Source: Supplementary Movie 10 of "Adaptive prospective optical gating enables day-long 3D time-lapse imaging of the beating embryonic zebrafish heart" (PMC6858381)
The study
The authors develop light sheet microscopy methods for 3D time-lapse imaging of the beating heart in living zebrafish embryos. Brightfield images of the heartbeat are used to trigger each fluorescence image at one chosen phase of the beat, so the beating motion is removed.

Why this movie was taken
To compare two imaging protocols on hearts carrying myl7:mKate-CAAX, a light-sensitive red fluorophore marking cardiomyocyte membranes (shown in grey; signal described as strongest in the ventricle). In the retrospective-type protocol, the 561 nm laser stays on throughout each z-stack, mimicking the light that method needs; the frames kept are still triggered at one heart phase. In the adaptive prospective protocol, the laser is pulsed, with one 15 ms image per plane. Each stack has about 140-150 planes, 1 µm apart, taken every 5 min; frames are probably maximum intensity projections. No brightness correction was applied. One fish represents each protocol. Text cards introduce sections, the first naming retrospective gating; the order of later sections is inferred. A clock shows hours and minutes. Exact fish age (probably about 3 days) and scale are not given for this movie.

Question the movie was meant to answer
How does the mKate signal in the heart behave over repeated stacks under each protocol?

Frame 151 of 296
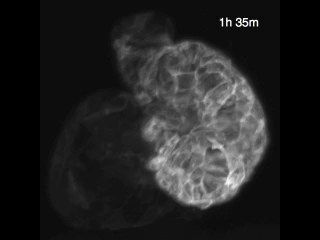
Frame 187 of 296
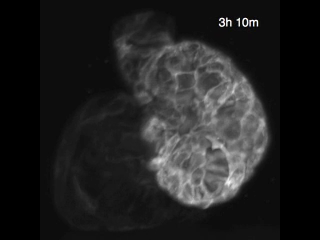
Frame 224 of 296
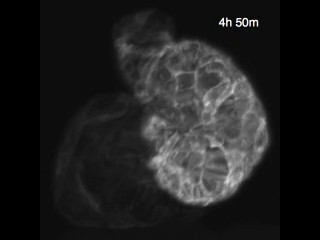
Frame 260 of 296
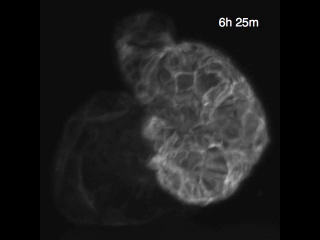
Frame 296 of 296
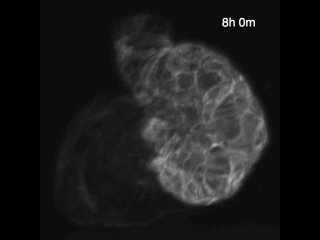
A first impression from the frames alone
Several parallel stripes emerge late across the upper part of an outer-curvature pocket. The frames show one or two short dark streaks here in the early and middle hours. From about 6 h 55 min these become several roughly parallel stripes, which are sharpest at 8 h even though total mKate is then at its lowest. Bleaching cannot add contrast of this kind. Inference: either fine ridges or cell edges become aligned in a trabecular field, or the wall wrinkles because the ventricle is captured slightly smaller or more contracted. Wrinkling would turn the stripes into a readout of load or filling. The background predicts only brightness change.

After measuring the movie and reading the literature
Heart-wall stripes fade, return, then fade
In one patch of one living zebrafish heart, faint membrane stripes about 5 micrometres apart, visible at the start, fade, sharpen again at about 7 hours and later fade; the cause cannot be settled from flattened images.

The ventricle here is about three days old, when its inner wall is forming trabecular ridges. The first reader saw parallel stripes emerge late in an outer-curvature pocket while the membrane dye faded.

What could not be settled comes first. The unprojected planes are unavailable, so the layer carrying the stripes is unknown. The one available test of my leading reading, stripe contrast against nuclear-field rotation, came out against it (shift p=0.88).

The stripes are real image features in one patch of one heart, with no independent repeat. The second dark trough deepens from 0.03-0.05 to 0.19 and a third reaches 0.10, mostly between 6.3 and 7.4 h. One bright stripe gains raw grey level while the ventricle loses it, so bleaching is not the cause. Spacing is about 5 um.

But 'emerge late' is too strong. The stripes are present in the first stacks at nearly their late contrast, then fade for hours and return. Movie 11, the same recording, shows a smaller rise, with a peak of 0.125 against 0.103 at the start, and a gradual third trough from about 4 h. There the stripes weaken after 8 h and become indistinct by 11-12.5 h. A neighbouring pocket has coarser stripes from the outset. A generic texture test did not single out the pocket.

Wrinkling of a smaller heart is not excluded, but is not favoured. Slow correlations between stripes and ventricle size or width exist (r=-0.36 to -0.60). For area and stripe 2 against width they vanish after detrending or high-pass filtering, and width fails a circular-shift test (p=0.15). Shortening at 6-7 h is mainly along the stripes, not across. The 10 nuclei around the pocket are closest before the stripes appear.

What coincides with the return is regional change: two other pockets alter most at 6-7 h, while square cells and atrium do not. Nuclei also move most in the 6.5 h window of the 13 before 10 h, although three other windows come near. My inference, at about 40%, is that small shifts in layer overlap make ordinary ridges more or less visible. True ridge alignment (27%), unrelated rearrangement (15%) and wrinkling (13%) remain open.

The paper parts read do not mention the stripes; its figures show trabecular ridges. The nearest opened study describes protruding, shape-changing cardiomyocytes over days. Only the hour-scale fading and return in one patch is left as new, and I rate it low.

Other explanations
(a) True alignment or growth of fine ridges, folds or myofibril-bundle edges, about 27%. FOR: absolute signal gain; gradual third trough; trabeculating stage. AGAINST: already there at t=0. Untested: no sarcomere or endocardial marker.
(b) Wrinkling of a smaller or more contracted wall, about 13%. FOR: ventricle area versus stripes r=-0.36 (p=0.0003, not corrected for autocorrelation); x-width versus stripe 2 r=-0.38 and versus stripe 3 r=-0.54 to -0.60 (stripe 3 not shift-tested); nuclear field near its smallest at 6-8 h and larger when stripes fade. AGAINST: area versus stripes detrended r=-0.08; width fails the circular-shift test (p=0.15) and high-pass is -0.02; area varies only about 3%; 6-7 h shortening is mainly along the stripes, whereas buckling needs shortening across them; the 10 nearest nuclei are closest at 5.5-6.25 h (area 0.95, stripes weak) and spread to 1.03 when stripes are clear. Those 10 nuclei may lie at different depths, so this lowers but does not exclude it.
(c) Unrelated local cell rearrangement at a patch chosen by eye, about 15%. FOR: no clean null; the pocket later remodels.
(d) Bleaching, compression, held frames or display, about 5%. AGAINST: raw stripe gain; held frames removed; visible in two renderings.

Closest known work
Nearest: PMC7000217 (opened, passages): trabeculating zebrafish cardiomyocytes change shape and extend membrane protrusions; same tissue, but single labelled cells compared over days (126, 175 hpf), no parallel stripes in the passages read. What is left as new is only the hour-scale fading and return of a few parallel membrane stripes in one patch, of unknown layer. PMC6858381 (source, opened): same heart, trabecular renders, no stripe dynamics. PMC8916774 (opened, passages): endocardial protrusions and multicellular trabecular ridges at 48-72 hpf; no parallel myocardial stripes in passages read. PMC11408654 (opened, passages): inner ridges and myofibril alignment in the atrium; other chamber, later and slower. PMC8576398 (opened, passages): live myofibrils with Lifeact-GFP; actin, not membrane. PMC5477525 (opened, no match for protrusion or wrinkling words). Searches for wrinkling gave no match in titles or openings.

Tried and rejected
Stripe contrast against width, height, area, rotation and local strain: weak slow correlations; none of the five shift-tested (width, area, rotation, local along, local across) passes, and high-pass values are all within 0.04 of zero. Any-orientation patch ranking: against the finding, but insensitive to fine stripes beside a bright edge. Automatic stripe angle: chose the loop edge. Optical flow and atrial-edge detector: unreliable, unused. Profile contrast after about 13 h: attributed to pocket deformation, not counted. Nuclear fits use 47 of 85 nuclei, 10 near the pocket.

